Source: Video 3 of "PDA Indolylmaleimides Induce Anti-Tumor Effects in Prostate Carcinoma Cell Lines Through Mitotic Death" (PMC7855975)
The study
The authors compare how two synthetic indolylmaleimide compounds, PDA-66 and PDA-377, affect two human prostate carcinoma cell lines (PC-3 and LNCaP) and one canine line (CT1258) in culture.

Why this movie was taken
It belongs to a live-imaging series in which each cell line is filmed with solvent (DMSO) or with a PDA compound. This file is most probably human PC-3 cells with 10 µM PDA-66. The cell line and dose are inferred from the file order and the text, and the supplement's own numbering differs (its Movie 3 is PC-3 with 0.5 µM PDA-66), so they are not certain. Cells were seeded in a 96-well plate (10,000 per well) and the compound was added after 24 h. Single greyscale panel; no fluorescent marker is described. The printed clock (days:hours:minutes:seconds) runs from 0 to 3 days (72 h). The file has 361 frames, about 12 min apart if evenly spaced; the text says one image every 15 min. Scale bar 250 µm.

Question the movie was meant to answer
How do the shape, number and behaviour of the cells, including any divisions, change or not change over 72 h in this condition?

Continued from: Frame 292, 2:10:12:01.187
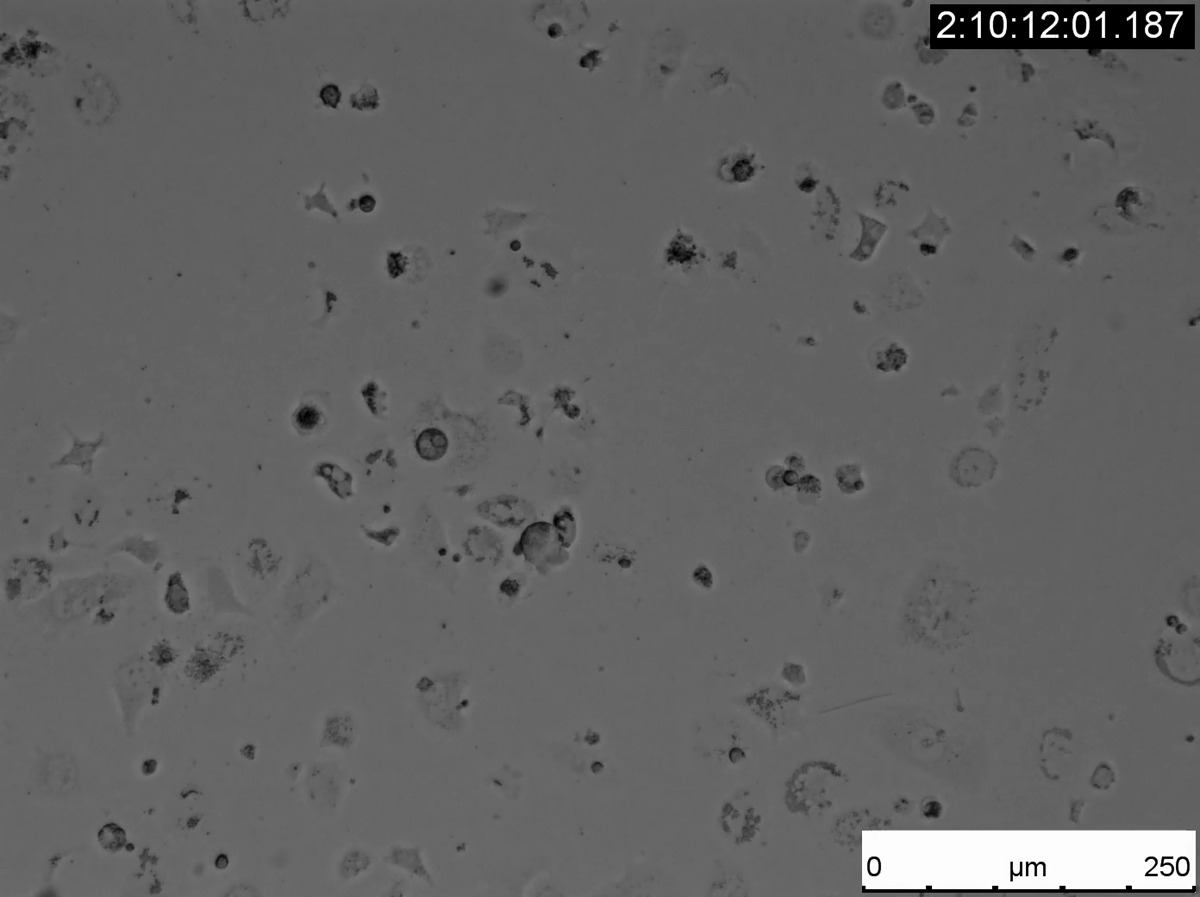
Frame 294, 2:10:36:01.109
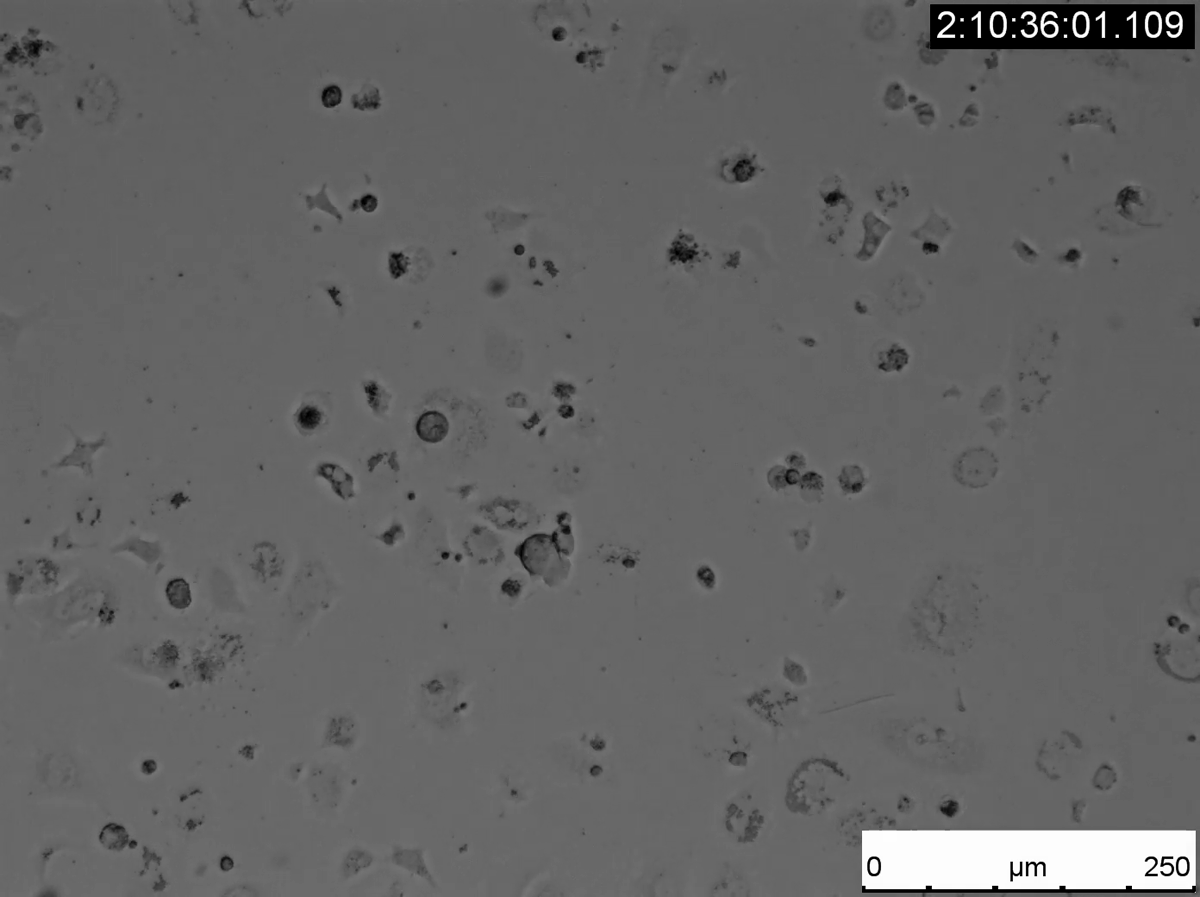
The remaining cells and fragments are still contractile, but the contraction is mostly reshaping them locally and not driving division. At lower left, an elongated dark body rounds within 24 min into a sphere about 20 µm wide. That is smaller than most of this culture's earlier mitotic spheres (about 25 µm), so contraction of a small cell or fragment seems likelier than mitotic entry. The ragged sheet below it retracts its long tail, and a pale flat cell nearer the middle also narrows, as expected when cortical tension outpaces adhesion.

Above the large bulging cell, a bent, lobed piece becomes a pale oval with separate dark bits beside it; a thin bridge has probably thinned or broken, giving unequal parts. The large cell's small neighbour also becomes more beaded, while the cell itself keeps its pale bulge.

The 25 µm sphere shifts about 14 µm yet stays single and within the outline of the speckled sheet, as a still-connected part would. The ragged dark clump does not change enough in this short time to show whether it is alive. I see no equal division.

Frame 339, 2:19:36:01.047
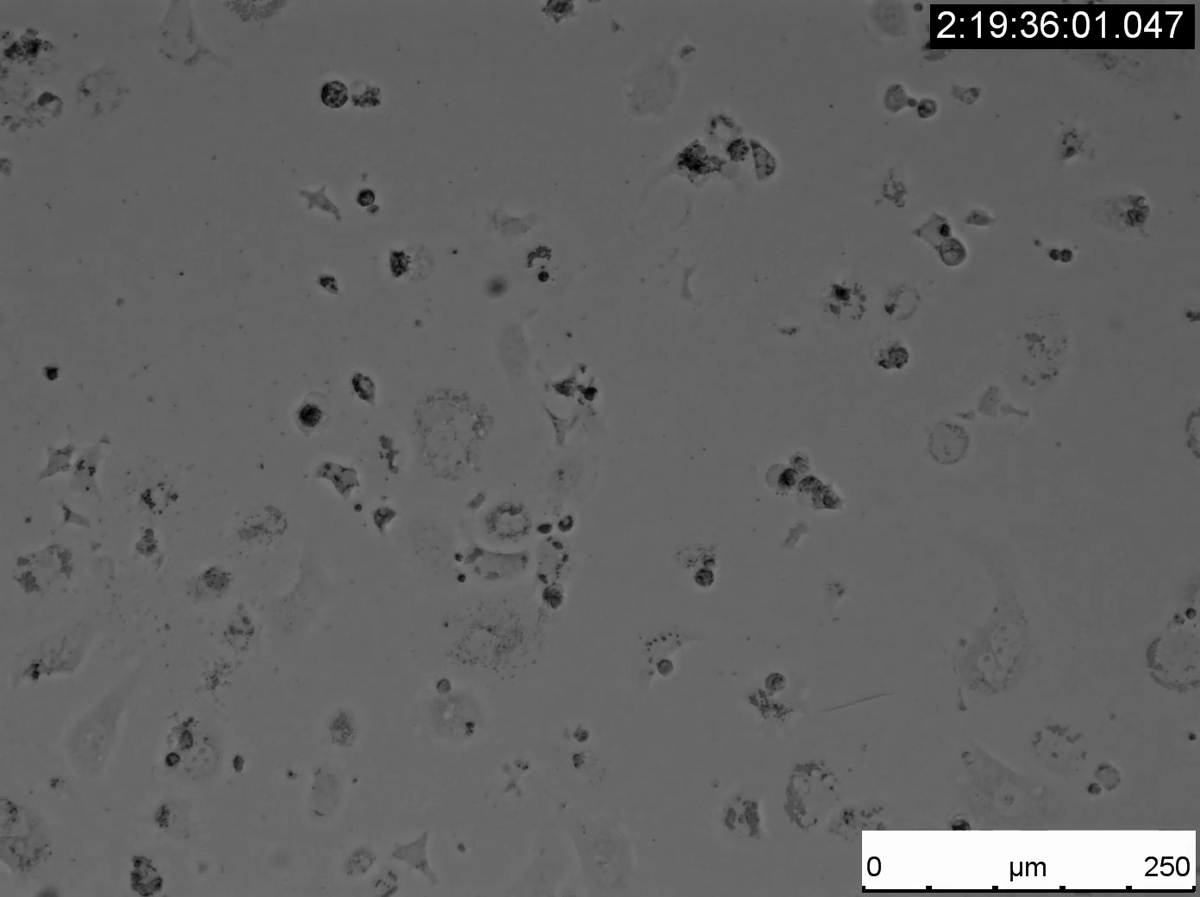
The last large rounded cells have now flattened without visible division, so the culture is mostly abnormal interphase cells, fragments and debris. The bulging cell below the small cluster, once the triangular cell, draws its bulges back into a smooth sphere by 59:36, then flattens as one piece from 60:00 and becomes a speckled sheet roughly 70 µm wide. It was rounded about 21.6 h and left that state without lobing, the cleanest slippage-like exit here: adhesion returned with no cytokinesis at all. The 25 µm sphere persists to 62:12, and 12 min later only the sheet it sat on remains, now with several pale nuclear compartments. It most likely flattened back into its own cell.

An arc-shaped lamella spreads from the crescent cell beside the ragged dark clump by 60:00, and the two together move about 65 µm to join another dark cell. A living cell is probably dragging or carrying this dark material, so the clump is not proof of death.

At lower right, the cell that had been binucleate bends into a crescent by 64:36, its nucleus visibly in several compartments, then draws out a tail, while at lower left a pale cell elongates. Polarity and migration thus persist, but no new large spheres form, consistent with stalled mitotic entry.

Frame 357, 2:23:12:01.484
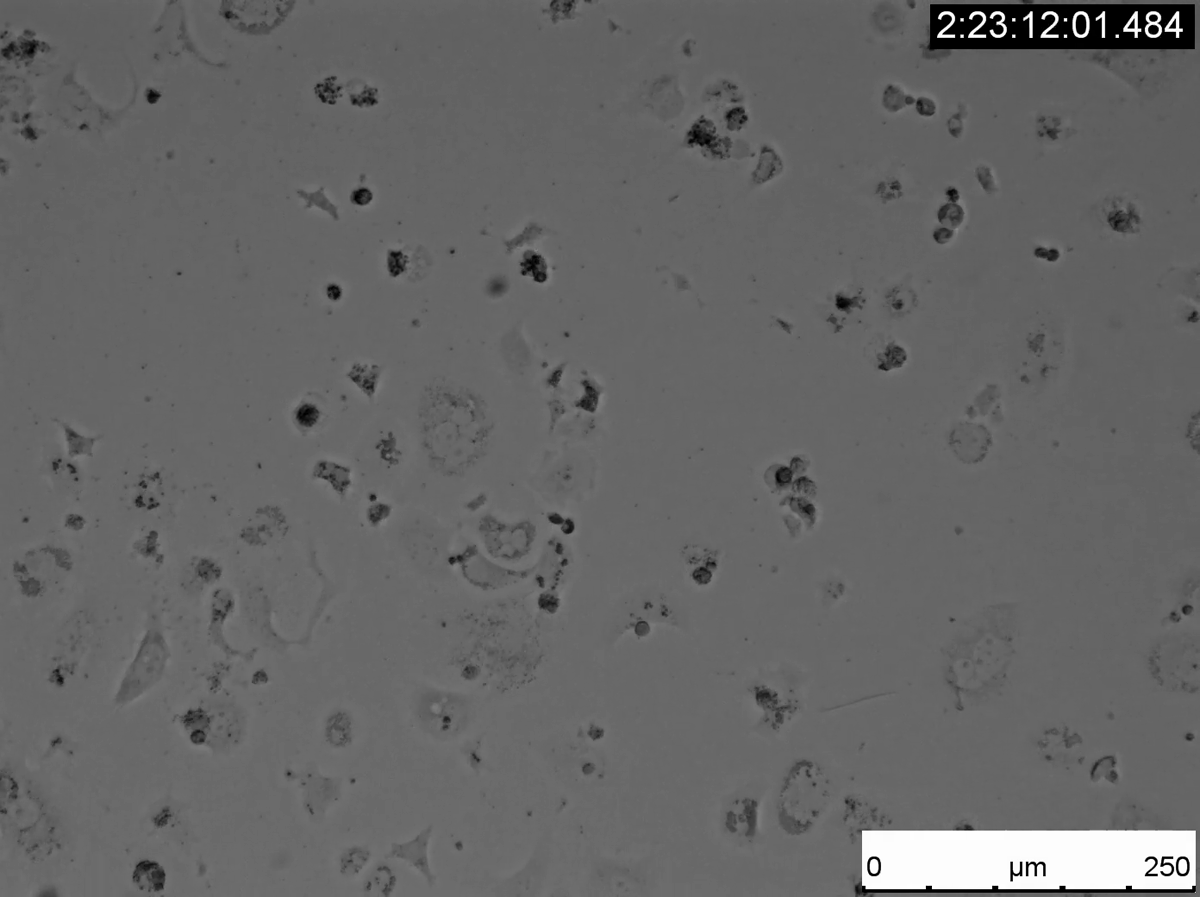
Near the end of the recording, the survivors remain contractile and motile but have not resumed dividing. At lower left, a broad pale cell develops a concave margin by 68:48 and ends as a thin, curved sheet, while its elongated neighbour pulls in its tail, shortens and moves up roughly 60 µm. At upper left, another sheet hollows into an arc. Such arcs suggest myosin tension between a few remaining adhesions.

At upper right, an angular flat piece attached to a small sphere retracts by 69:24; by 70:00 the sphere carries two smaller knobs, ending as an unequal row of three. This is contraction or blebbing, not orderly cytokinesis. A beaded ring above the cluster collapses into a dark clump by 68:48 and stays compact, perhaps dying.

The wide speckled disc above the cluster, which rounded at 34:24 and broke up at 50:00, barely changes and shows several pale compartments, some with a nucleolus-like dot. It looks like a multinucleated interphase cell; whether it has stopped cycling cannot be read from stillness. I see no new large spheres or equal division, but without a chromatin marker the nature of the stall is not proven.

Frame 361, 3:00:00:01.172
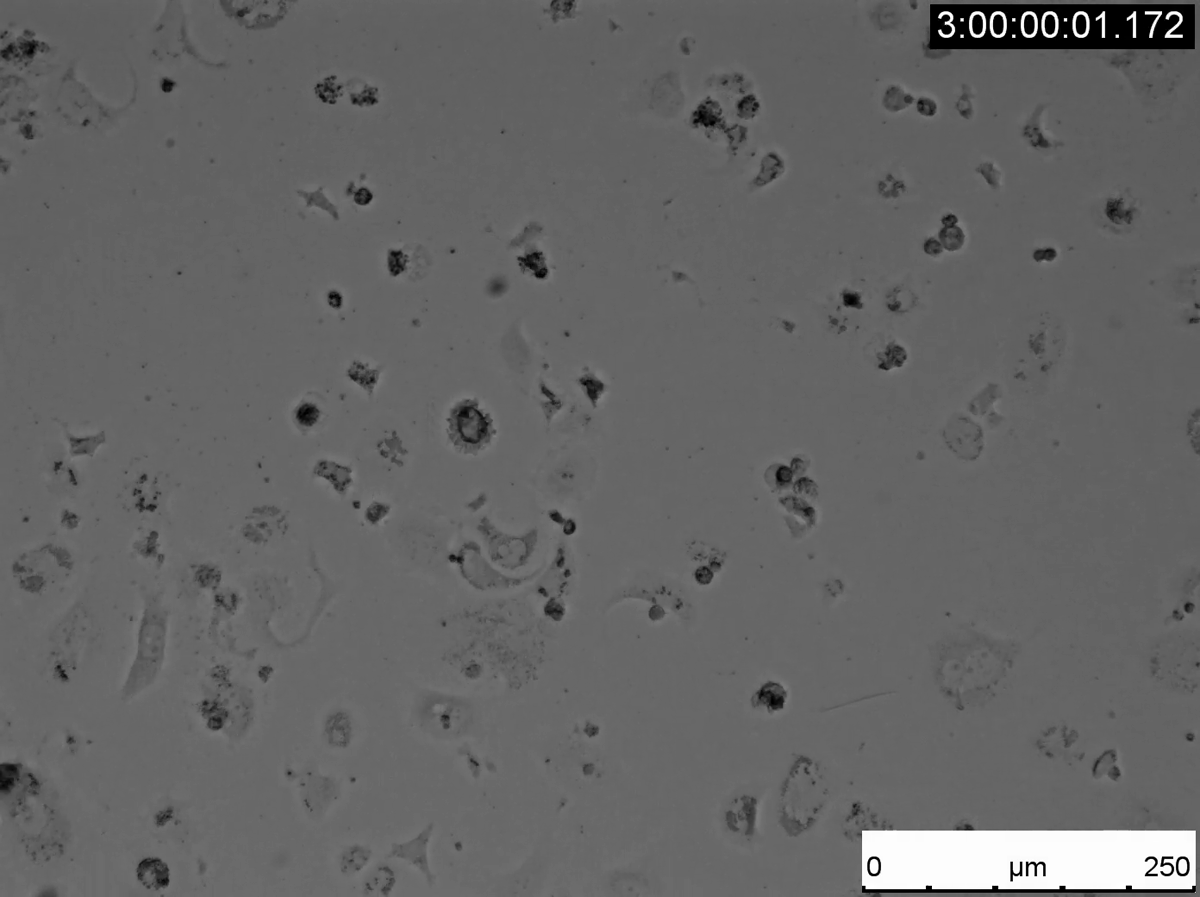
The wide speckled disc above the cluster suddenly contracts. It is unchanged until 71:48, about 56 by 70 µm with several pale compartments, some holding nucleolus-like dots, that suggest a lobed nucleus or several nuclei. By 72:00 it is about 40 µm wide, with a scalloped rim around a dark ring. This is its second rounding, after the one at 34:24. Such rapid cortical contraction could mark a slipped cell entering mitosis again, but the knobbly rim fits apoptotic blebbing at least as well, and the recording ends before the two separate.

At lower centre, a ragged dark cell also compacts to roughly 25 µm, perhaps as a contracting fragment or dying cell. At upper right, a small speckled cell draws out into a tailed crescent, so some survivors still polarise.

Over 72 h I saw no clear equal division, whereas the companion film that proliferates normally, probably the solvent control, shows more than thirty in its first 30 h at the same frame rate. Prolonged rounding, disordered breakup and re-flattening best fit mitotic arrest and slippage. Reported tubulin depolymerisation by PDA-66 (PMC5085236) would explain them, though neither chromosomes nor microtubules are visible here.

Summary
These cells, probably PC-3, seem to enter mitosis but rarely, if ever, complete it. An adherent cell normally rounds, builds a spindle, satisfies the checkpoint, divides and re-spreads. Here most of about 55 cells began flat and in interphase. Some retracted their tails by 01:36, and rounded cells rose from about ten to 27 by 06:48 and 35 by 14:24, probably mainly through mitotic entry, with some interphase contraction. About twenty stayed round for more than 11 h, and one for about 25 h, which suggests a checkpoint that was never satisfied.

From about 12 h, rounded cells broke abruptly into unequal lobes. Many lobes re-adhered as thin, speckled sheets or merged again, as expected from slippage with disordered cleavage; others shrank to dark beads, probably dying. Round cells fell to about 15 by 27:36 and six by 43 h, although three large flat cells rounded as late as 34–38 h. By 64 h no large spheres remained. Survivors, some with nuclei in several compartments, still contracted and crawled, but net proliferation was not evident.

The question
The movie answers this largely. Shape and behaviour are clear: flat cells at 00:00 become mostly spheres by 14:36, mixed spheres, speckled sheets and beads at 34:24, and irregular cells, fragments and debris at 58:12 and 72:00. I saw no clear division into two equal daughters. Sampling every 12 min should not hide many: a companion film of the series, probably the solvent control, shows more than thirty in its first 30 h and grows almost to confluence. Its rounded cells usually split within about an hour; there a round phase lasts a median 1.4 h, against 7 h here. Final cell number is unresolved, because breakup makes fragments and object counts would overstate living cells. Arrest and slippage fit best, and PDA-66 is reported to depolymerise tubulin (PMC5085236), but a chromatin marker is needed to confirm mitosis. The comparison rests on one well each, the companion's identity is inferred, and cell line and dose are also uncertain.

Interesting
1. Fragments re-spread and move after breakup (12:24–14:36, above the small cluster). Some may be cytoplasts without nuclei, others unequal daughters. Re-spreading is well supported; nuclear content is unknown. H2B-GFP with a membrane marker would show which pieces inherit chromatin, merge or survive.

2. Two large flat cells round up only at 34 h, reaching about 35 µm against a usual 25 µm, nearly three times the volume. One shows two nuclei within the first hours and stays flat until then; the other gains a multi-part nucleus without being seen to round. Both later break up and return as one flat cell with several nuclear compartments, and one contracts again at 72:00. They were probably polyploid before their first arrest, not made so by slippage in this film. Confidence is good for the history, low for DNA content. FUCCI with H2B imaging, plus DNA-content measurement, would test this.

3. Some cells polarise, elongate or crawl as crescents while neighbours collapse. The triangular cell stretches to about 230 µm at 27 h, rounds only at 38 h, and flattens again at 60 h in one piece, without lobing. Microtubules may therefore be only partly disturbed, or sensitivity may depend on cell-cycle stage, with actomyosin driving the arcs. Confidence is moderate for the behaviour, low for the cause. Live tubulin imaging in synchronised cells, with and without a ROCK or myosin inhibitor, and compound washout would separate these.

